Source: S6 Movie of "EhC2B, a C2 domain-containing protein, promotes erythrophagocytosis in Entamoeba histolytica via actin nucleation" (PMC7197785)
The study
The authors study EhC2B, a protein of the parasitic amoeba E. histolytica with an N-terminal C2 domain and a proline-rich C-terminal end. They examine where it is in the feeding stage of the amoeba (trophozoite), and test whether it has a part in the uptake of red blood cells (erythrophagocytosis) and in actin assembly.

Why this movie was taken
It is one of the live recordings of GFPEhC2B in the presence of red blood cells. Trophozoites overexpressing GFP-tagged EhC2B were incubated with red blood cells (RBCs) for 2 minutes and imaged at once by continuous scan on an inverted confocal microscope (60X oil objective). Single panel: green is GFPEhC2B, laid over a grey transmitted-light image. The red blood cells carry no stated fluorescent label here. There are 12 frames; the printed clock runs from 00:00 to 00:51 sec, read here as 51 s, so about 4 to 5 s apart if evenly spaced. Scale bar 10 µm.

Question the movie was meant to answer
Where is GFPEhC2B in living trophozoites in the presence of red blood cells, and does its distribution change over time?

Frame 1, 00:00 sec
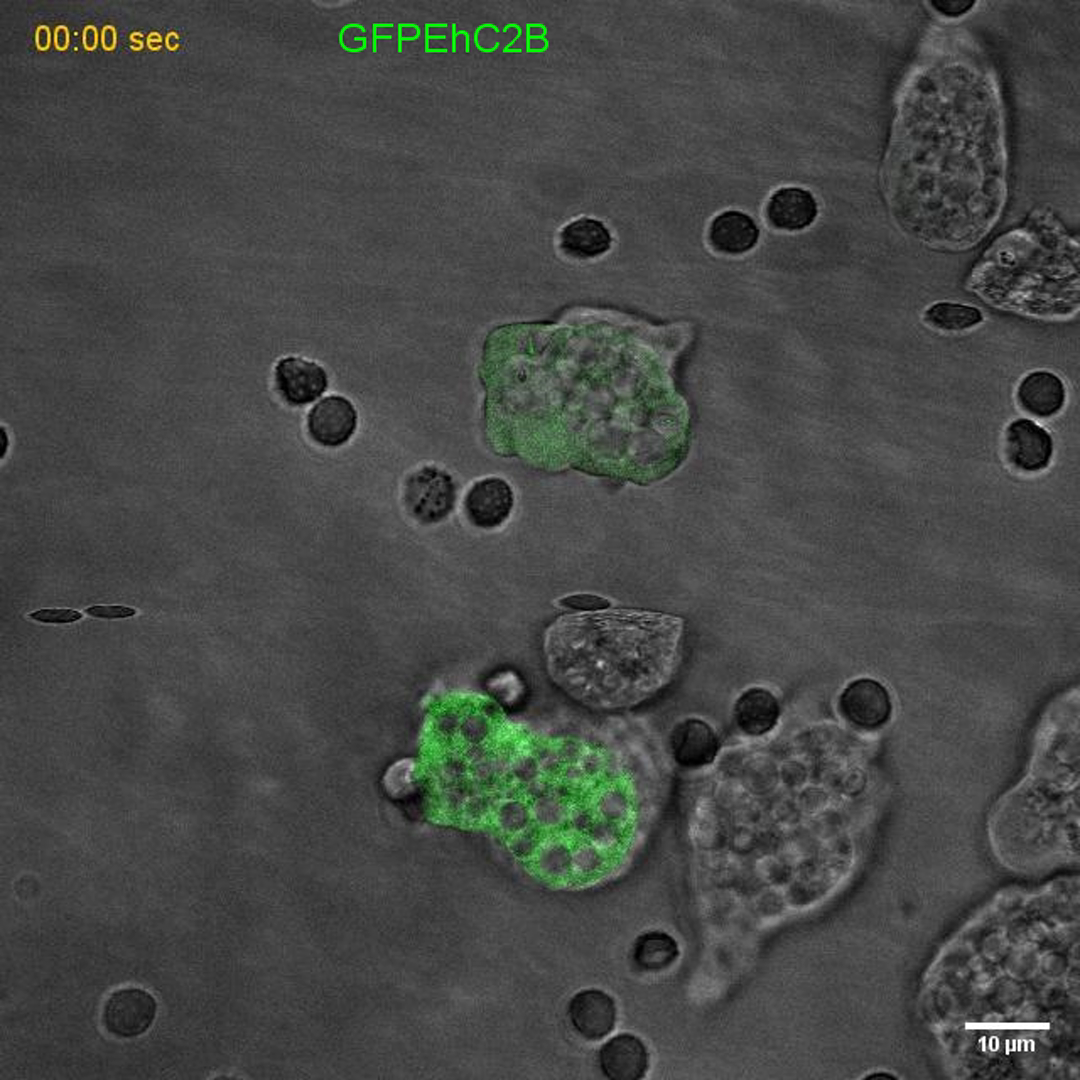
Entamoeba trophozoites feed by crawling up to red blood cells, binding them through surface lectins, and wrapping them in an actin-driven phagocytic cup that closes into a phagosome. In other work on this amoeba, the C2-domain kinase EhC2PK binds phosphatidylserine membranes when calcium is present, gathers where red cells attach and recruits EhCaBP1 and then the kinase EhAK1, coupling contact to actin assembly (PMC4192601, PMC4672914). EhC2B's C2 domain could likewise bring it to membrane, while its proline-rich end could engage actin regulators; the movie asks whether GFPEhC2B gathers where the amoeba meets its prey.

At the start, the brightest trophozoite, about 31 µm long, holds GFPEhC2B throughout its cytoplasm, and the many round vacuoles packed inside it exclude the protein. Some may be phagosomes, but without a red-cell label their contents are uncertain. Two small refractile bodies, perhaps out-of-focus red cells, touch or nearly touch its narrower end. Beside one, a patch as dark as the free red cells is wedged against the amoeba, wider than the dark fringe around the other body, so prey may already be bound here. No bright GFPEhC2B cup surrounds any of them. A second trophozoite carries much less protein and its neighbours none detectable, probably because expression varies. Most red cells lie free as discs about 5-6 µm across; the flattened ones and the flat-topped neighbour probably reflect sample movement during the scan.

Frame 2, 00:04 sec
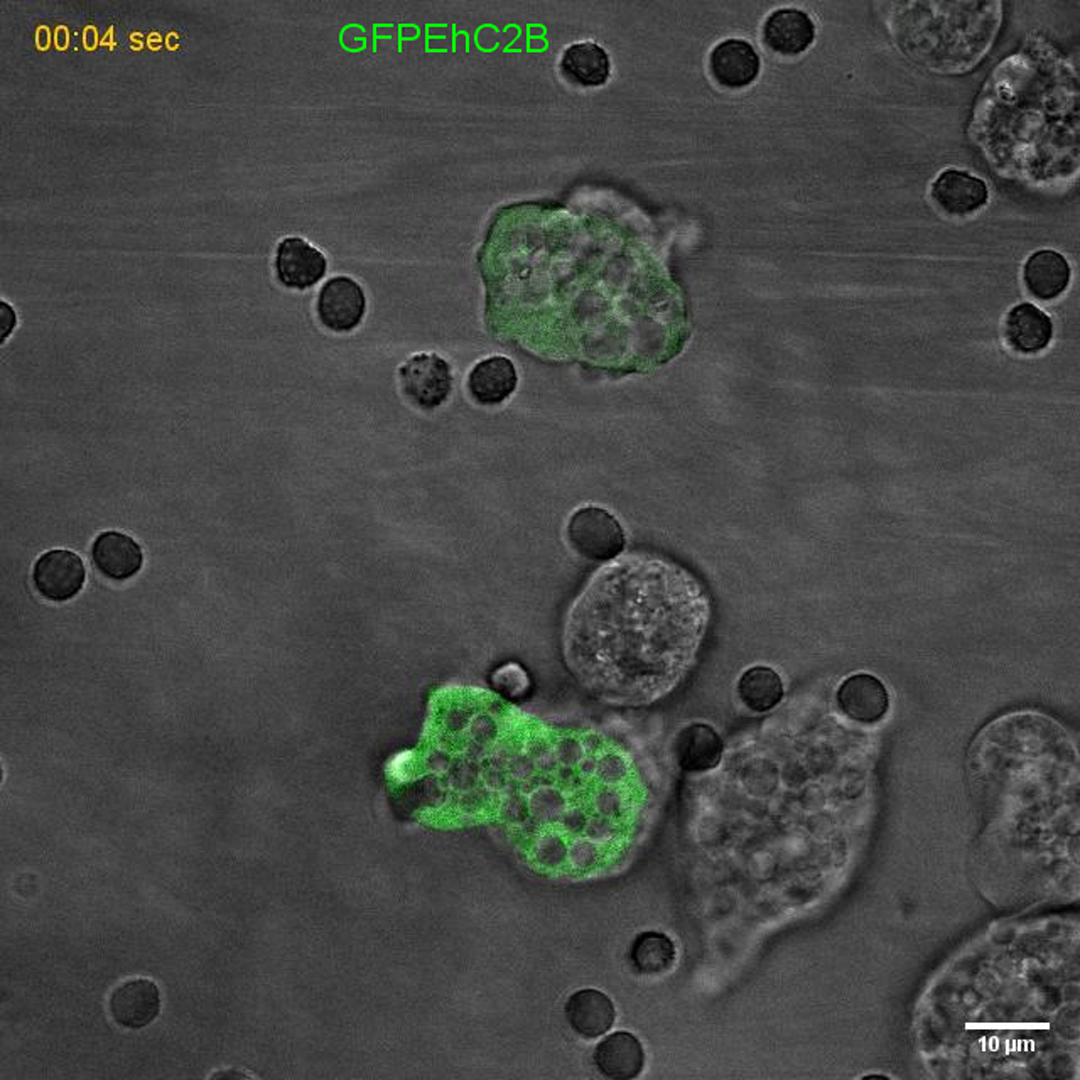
The bright trophozoite is pushing cytoplasm around a dark body at its narrower end. A GFPEhC2B-filled cap now covers the position of the small refractile body that sat unlabelled four seconds ago, and beside it a dark pocket about 4.5 µm across lies between two edges of the cell. The pocket is as dark as the free red cells and clearly darker than the medium, so it probably holds prey rather than only fluid, although shading from the refractile body could add to this. The two edges could then be the arms of a starting cup.

The cap looks strongest because bright transmitted light lies beneath it; where that light is weaker, GFPEhC2B in the cap is no brighter than in vacuole-poor cytosol on the cell's flank. The protein therefore reaches the contact site with the cytoplasm, and recruitment to the membrane by its C2 domain is possible but not shown. A bleb filling with cytosol over the body would look similar.

The second small body gains no comparable cap, so touch alone is not enough here. Shifting vacuoles suggest the cytoplasm is streaming.

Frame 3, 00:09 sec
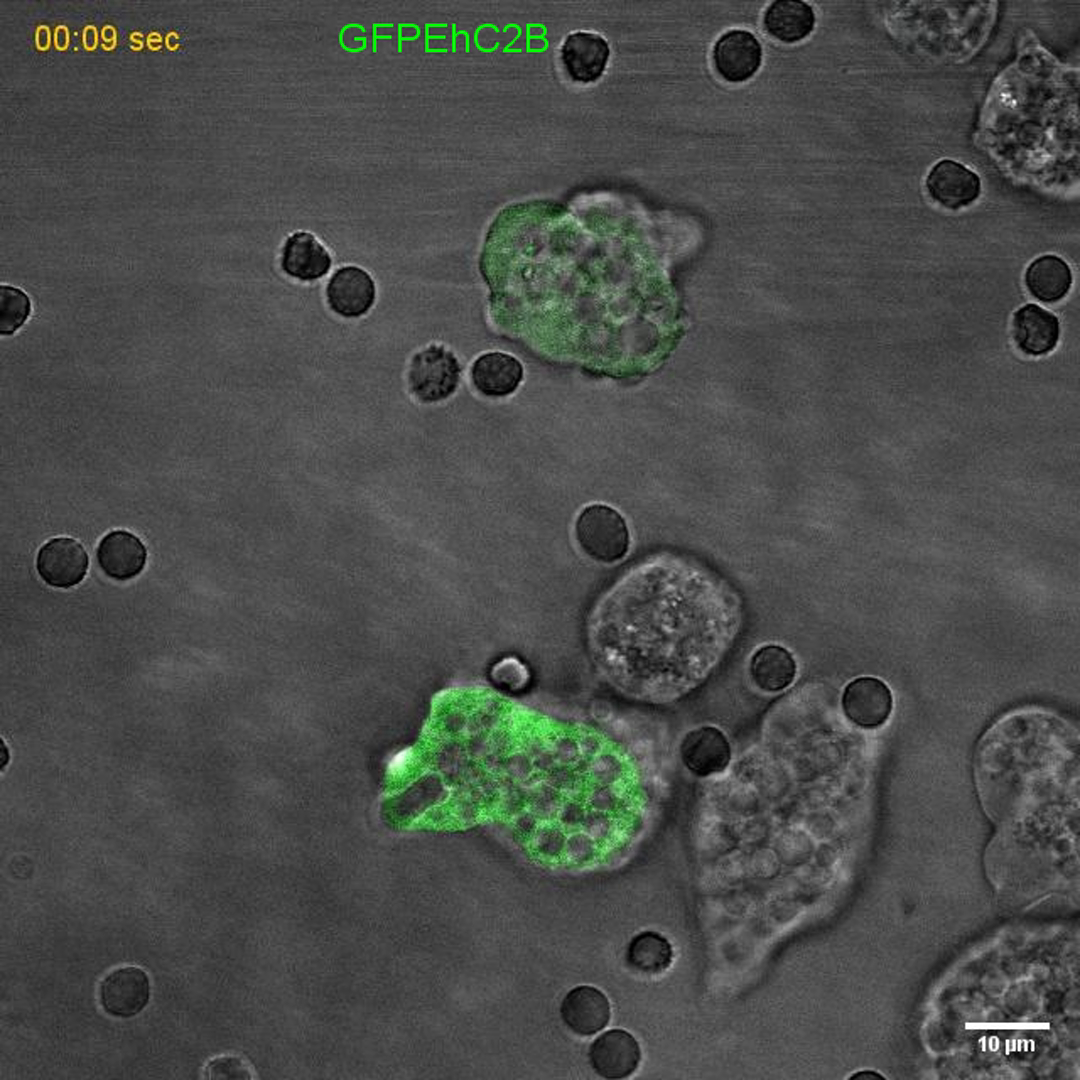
The bright trophozoite has probably drawn a red cell into a closing phagosome. The dark pocket that opened outward between two cell edges five seconds ago is now ringed by GFPEhC2B cytoplasm, as an elongated space roughly 8 by 3 µm. That would fit a red cell lying edge-on or squeezed as the cup arms met, presumably driven by actin, which is not labelled here. One optical plane cannot show that the membrane has sealed, and a fluid-filled pocket remains possible.

GFPEhC2B reaches around the outer side, perhaps with a thin brighter line at the inner end, but the ring is hardly stronger than the cytosol elsewhere. The protein is therefore present in the closing arms without clear enrichment. The earlier cap now looks less like the cup itself: it has shrunk to a whitish edge spot while closure happened beside it.

The second small body still touches without being wrapped, so uptake is local.

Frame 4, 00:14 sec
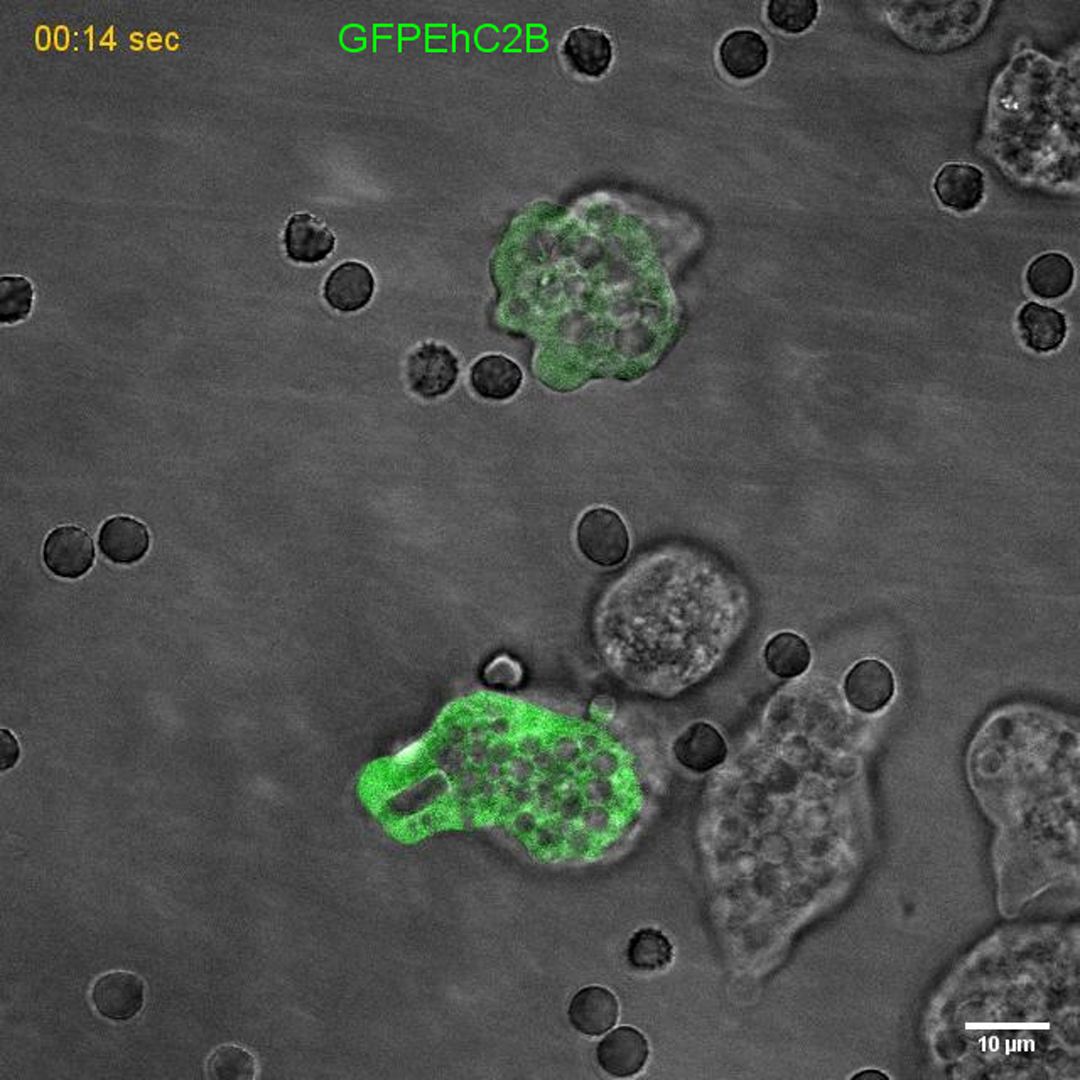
The bright trophozoite now holds its presumed red cell well inside. It has pushed a lobe about 3 µm past the pocket in five seconds, while the pocket itself barely moved, so cytoplasm flowed around and beyond it, probably under actin-driven or hydrostatic pressure. A broad band of GFPEhC2B cytoplasm now separates the pocket from the medium, which strengthens the case for closure, although its contents remain unidentified.

GFPEhC2B fills the new lobe evenly. The lobe looks bright largely because few vacuoles displace cytosol there, and the pocket's pale rim is mostly refractive, so there is no clear phagosomal coat. Any earlier recruitment has either dispersed or was never strong.

On the side facing the round neighbour, a faint clear sphere has acquired weak GFPEhC2B, probably a bleb filling with cytosol; this makes the bleb explanation for the first cap more plausible. The dimmer expressing cell also extends a smooth, unenriched lobe near free red cells. The small refractile body remains unwrapped.

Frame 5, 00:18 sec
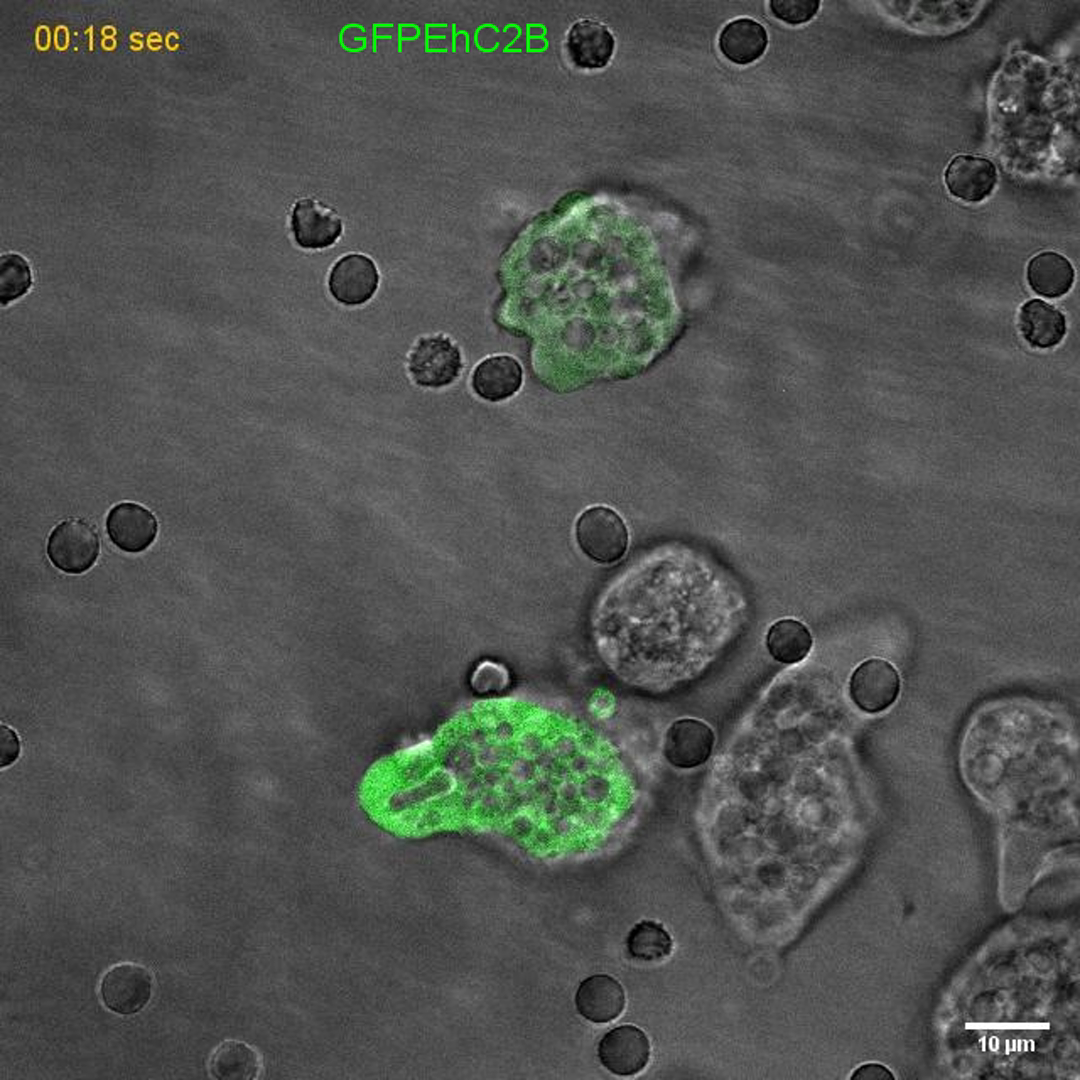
The bright trophozoite is now tightening around its internalised pocket instead of advancing. The lobe's tip has hardly moved, but its outline has rounded and cytoplasm has filled in on both sides. The pocket has narrowed from about 3 to nearly 2 µm while staying about 8 µm long. That could be a deformable red cell squeezed as the amoeba closes on it, or fluid leaving a closed phagosome. Part of the change may instead be a shift of plane: GFPEhC2B signal now lies over the inner half of the pocket, which excluded it almost completely five seconds ago, so cytoplasm above or below is probably entering the optical slice. The interior, nearly as dark as free red cells before, is now paler than they are, which leaves its contents open. The pale rim is bright mainly in transmitted light and shows no distinct GFPEhC2B coat.

Opposite the round neighbour, the small sphere has gained GFPEhC2B, strongest around its edge, as the cell body draws back from it. It is probably a bleb filled with cytosol around a small vacuole, its neck out of plane; membrane-bound EhC2B or a cup around a small target is also possible.

The refractile body remains unwrapped.

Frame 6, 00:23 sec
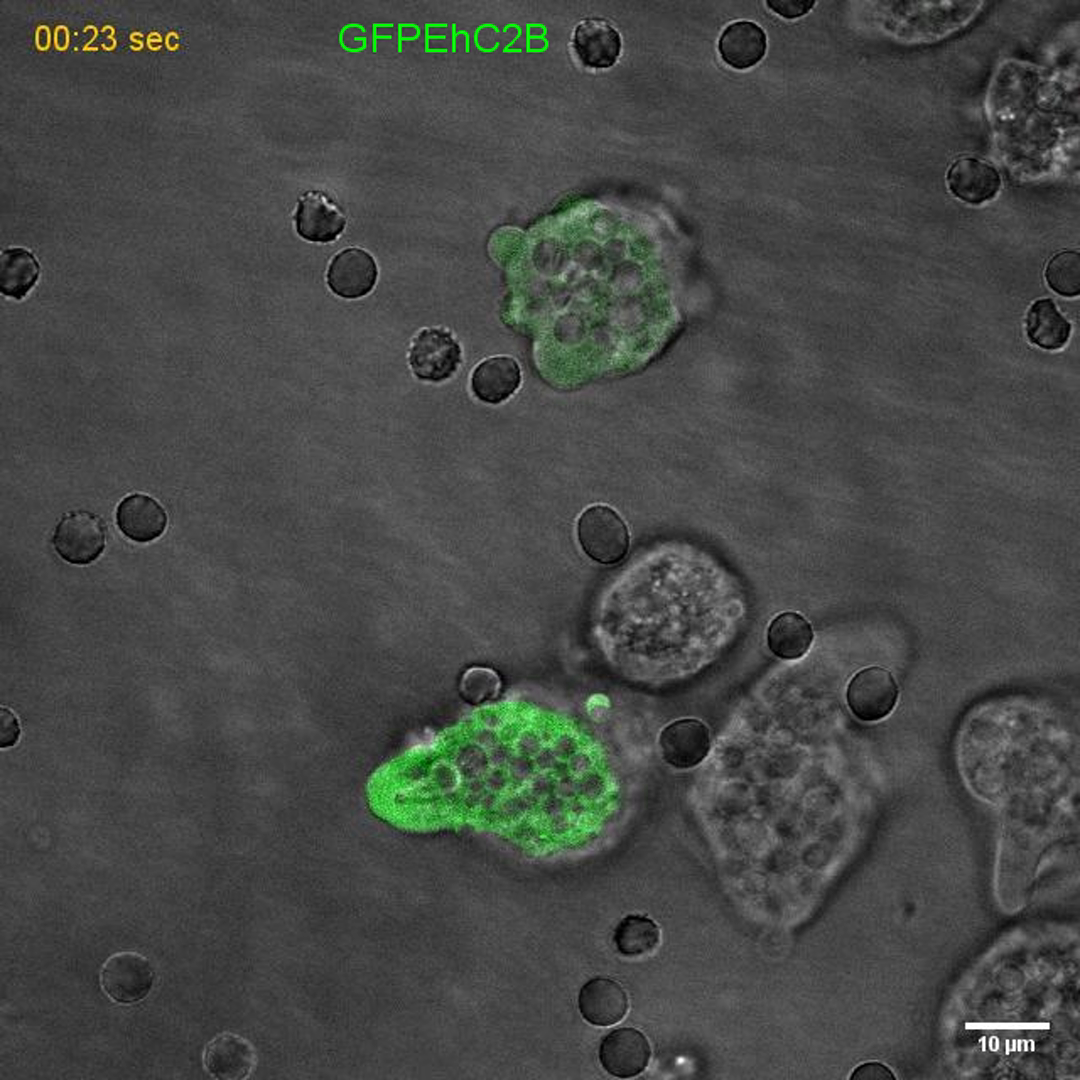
The bright trophozoite has squeezed most of its internal pocket shut. The outer part, about 2 µm wide five seconds ago, is now a thin slit, while the inner end has become a round, pale-rimmed space about 3.5 µm across. A tubular invagination may be emptying into a vesicle as cytoplasm closes around it. Size does not rule out prey: red cells deform, a piece could be bitten off, and in another recording of this study (S4 Movie) a red cell drawn into a similar elongated pocket gathers into a rounded compartment as the outer part narrows. In other work the amoeba takes up pieces of living nucleated cells through long, thin tunnels (PMC5524646). A fluid-filled or macropinocytic pocket, or a focus shift, remains possible, so I cannot yet name the contents.

GFPEhC2B fills the cytoplasm around both slit and vesicle without a convincing coat, while the labelled rear edge draws in by about 2 µm.

In the small sphere, GFPEhC2B now forms a crescent away from the cell body, fitting cytosol displaced by a moving vacuole. The dimmer expressing cell has pushed out a smooth, evenly labelled bleb with no red cell touching it, so blebbing here needs no prey. The refractile body remains unwrapped.

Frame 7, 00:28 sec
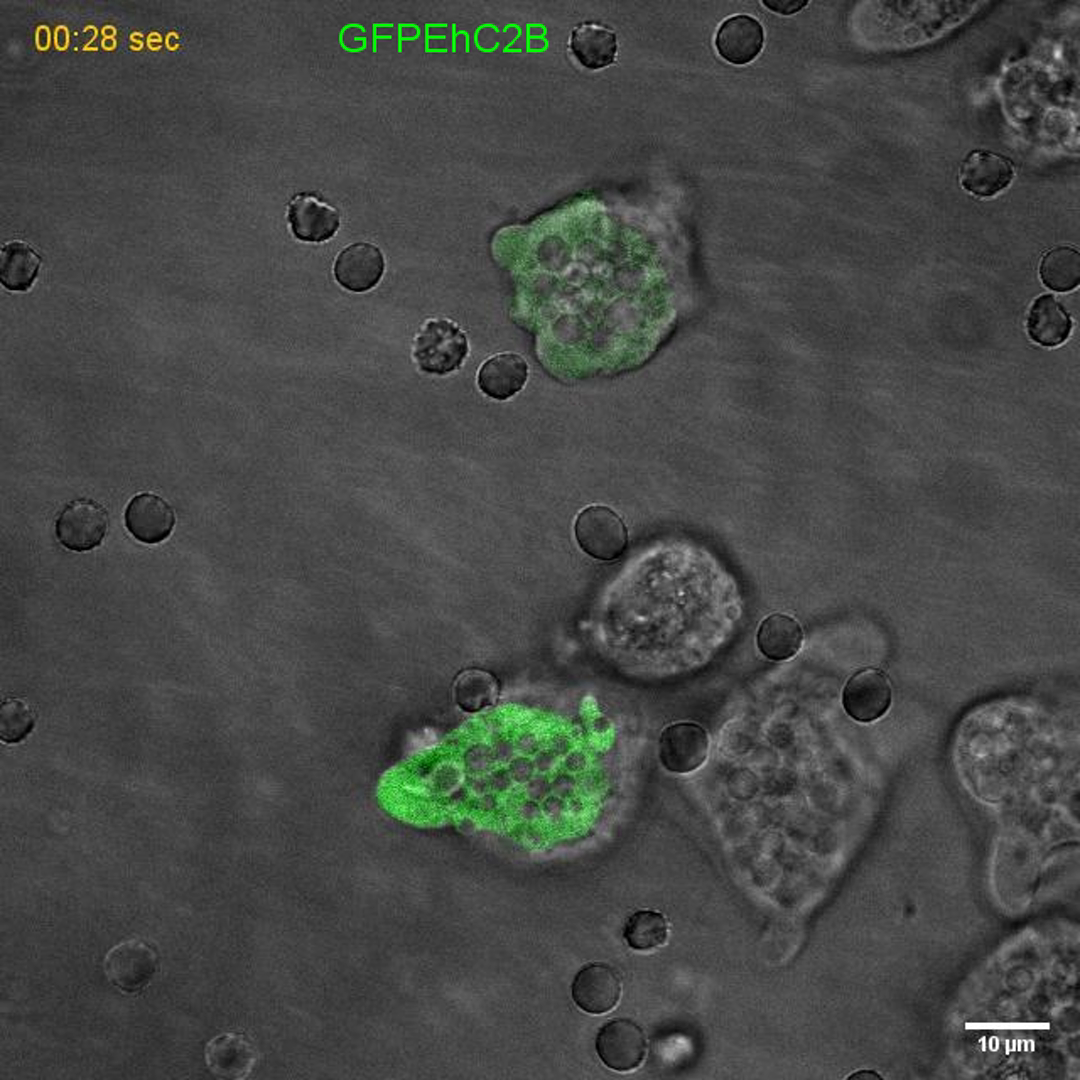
The bright trophozoite's small sphere now joins its body in this plane: five seconds ago it looked detached, and now a short GFPEhC2B-filled finger rises beside a dark round vacuole, continuous with the rear cytoplasm. This supports the bleb or protrusion explanation, with its neck previously out of plane. A tiny cup around something small is still possible, but the protein is no stronger here than in the cytosol.

At the front, the tip draws back about 1 µm and the slit shrinks to a faint line, while the round vesicle keeps its place and size. The tubular part may therefore have sealed, or left the optical plane, leaving a vacuole with no GFPEhC2B coat; whether it holds prey or fluid is not shown.

The refractile body now looks like a red cell about 5 µm wide, probably because it came into focus, and it presses against the amoeba with no enriched cup. An unlabelled neighbour shows a similar finger at its tail, away from any red cell, where a clear round knob had already been visible for more than ten seconds. Such protrusions therefore need no detectable GFPEhC2B.

